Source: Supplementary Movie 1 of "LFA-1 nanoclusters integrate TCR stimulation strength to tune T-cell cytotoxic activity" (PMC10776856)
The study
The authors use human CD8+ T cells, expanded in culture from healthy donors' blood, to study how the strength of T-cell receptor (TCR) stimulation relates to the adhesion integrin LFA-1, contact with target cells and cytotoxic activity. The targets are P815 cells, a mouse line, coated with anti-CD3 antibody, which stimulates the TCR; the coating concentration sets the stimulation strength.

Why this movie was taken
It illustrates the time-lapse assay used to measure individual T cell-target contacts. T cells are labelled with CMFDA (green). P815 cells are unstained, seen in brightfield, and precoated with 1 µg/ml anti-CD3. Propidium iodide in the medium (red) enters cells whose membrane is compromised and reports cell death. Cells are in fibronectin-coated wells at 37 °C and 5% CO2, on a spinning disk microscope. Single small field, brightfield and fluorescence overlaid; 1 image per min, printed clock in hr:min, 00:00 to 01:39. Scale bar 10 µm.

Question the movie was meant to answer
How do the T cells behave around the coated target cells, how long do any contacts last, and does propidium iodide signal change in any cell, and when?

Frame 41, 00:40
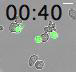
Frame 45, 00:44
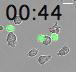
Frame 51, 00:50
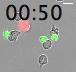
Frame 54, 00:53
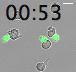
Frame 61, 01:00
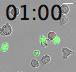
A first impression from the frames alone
The T cell keeps its dead target for about an hour after collapse and some 40 min after dye entry. Seen: contact, lasting from 00:24, survives collapse at 00:31-00:32, dye entry at 00:54-00:55 and repeated swinging of the corpse. Gaps first open at 01:35-01:38. Known: CTLs often detach once the target is apoptotic, which permits serial killing. Inference: Fc-held anti-CD3 on the corpse, unlike peptide-MHC, may keep TCR and LFA-1 engaged after death. If so, contact duration in this redirected assay measures antibody-dependent retention as well as killing.

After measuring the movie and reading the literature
A killer T cell holds its dead target
One killer T cell stays pressed against its collapsed target for about an hour, which is ordinary for this assay: the paper's own plots show killing contacts lasting far longer than the time needed to deliver the kill.

What cannot be decided comes first. The proposed cause, anti-CD3 still held by Fc receptors on the corpse, needs killed targets without anti-CD3, or blocking reagents added after collapse. Neither exists here, and there is no second movie. The count is 1 of 1 scorable kill; a neighbouring T cell's target is too ambiguous to score.

What is seen is sound. A killer T cell normally docks, delivers a lethal hit and leaves. This one meets its target at 00:24-00:25. The target turns from a smooth disc to a ragged cluster at 00:31-00:33 and later a small round body. Red becomes sustained at 00:54: about 22 units, against -2 before collapse and 2 between, and this step survives shifting the measured spots. The corpse swings around, yet the two cells stay about 7 µm apart centre to centre with no background between them.

Several measurements complicate it. Red flickers at 00:32-00:36, and at 00:36 it exceeds both controls, so membrane damage may have begun about 18 min before the reader's time. The later red is uneven and nearly vanishes at 01:31-01:34. The gaps at 01:35 and 01:38 are under one pixel and close between, so the end is loosening, not proven detachment. Contact lasted at least 71 min, about 63 after collapse.

The paper measured this. Its schematic runs contact past dye entry to release of a dead cell. At this dose lethal contacts average about 98 min while the hit takes about 14 (read from the plot), and the text says contacts largely exceeded lethal-hit time. This cell is, if anything, shorter than average. That contact time includes long attachment to dead targets is thus already in print.

Evidence on cause leans against a simple antibody dose effect: lethal contact times are similar at 1, 2.5 and 10 µg/ml and doublets plateau from 0.1 µg/ml, although saturation, the recording limit and a viable-cell gate weaken both. In a close human CD8/OKT3-P815 system, CTLs leave apoptotic targets and kill again, and a drug that keeps LFA-1 at the synapse impairs this. In NK cells, blocking CD16 shedding leaves one attached to an antibody-coated dead target to the end of recording. LFA-1 or ICAM-1 blockade in the source paper lowers contacts but was not given after death.

My inference is ordinary slow synapse disassembly, with antibody a possible contributor. For this one cell the retention is shown; its mechanism is not.

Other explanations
1) Fc-held anti-CD3 keeps the TCR engaged after death (reader's idea). For: plausible, as antibody binding is long-lived (established knowledge). Against: lethal contact means nearly flat across 1, 2.5 and 10 µg/ml (about 98, 101, 94 min, read), and T cell-P815 doublets plateau from 0.1 to 10 µg/ml (that gate takes viable events, so it does not count corpses). Saturation and the roughly 150 min ceiling could hide a dose effect. CTLs on OKT3-loaded P815 at 5 ng/ml detach and kill again. About 40% as contributor, about 15% as main cause.
2) Passive stickiness of a dying cell, or an arrested T cell. For: the T cell is round and nearly stationary. Against: apposition persists while the corpse swings. About 25%.
3) Impaired or dying T cell. Against: it keeps its green label to the end and turns no clear red. About 5%.
4) Swapped target identity while other cells pass (frames 46-48). Against: the ragged body is continuous at 1-min steps. About 7%.
5) Display or compression artefact. It affects weak red and its timing, not contact. About 3% for contact.

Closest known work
NEAREST: PMC10776856, the source paper (opened: passages, Figs 5-6, Supplementary Figs 5 and 8): same assay, same result in aggregate. Left as new: only an untested suggestion that anti-CD3 on the corpse does the holding.
PMC4979520 (opened, passages): human CD8 CTLs on OKT3-loaded P815; apoptosis signs 15 min after contact; detachment facilitated by target death; WF-10 impairs detachment with more LFA-1 at the synapse. Differs: retention is drug-induced.
PMC5059872 (opened, passages): commentary on the same LFA-1/L-plastin switch.
PMC6122987 (opened, passages): NK cells on rituximab-coated targets; with CD16 shedding blocked, an NK cell stays attached to a dead target to the end of recording (480 min). Antibody-linked retention of a dead target, but via CD16. It cites Jenkins 2015 (caspase block prolongs contact), not opened.
PMC1828617 (opened, passages): some NK cells stay attached after lysis.
PMC7614748 (abstract opening only): TCR shedding ends signalling and lets CTLs disengage.

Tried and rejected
Automatic red search around the tracked T cell: confounded when the tracker jumped to the neighbour at frame 80; replaced by hand-placed positions and checked by jitter. Isolated grey cells as red control gave zero, too lenient because colour bleed occurs near coloured cells; other T cells' targets used instead. Left T cell as a second retained kill: looked at again and rejected as unscorable. Duplicate frames rejected. Searches for a direct comparison of post-death contact with anti-CD3 versus peptide found nothing, in titles and abstracts only.

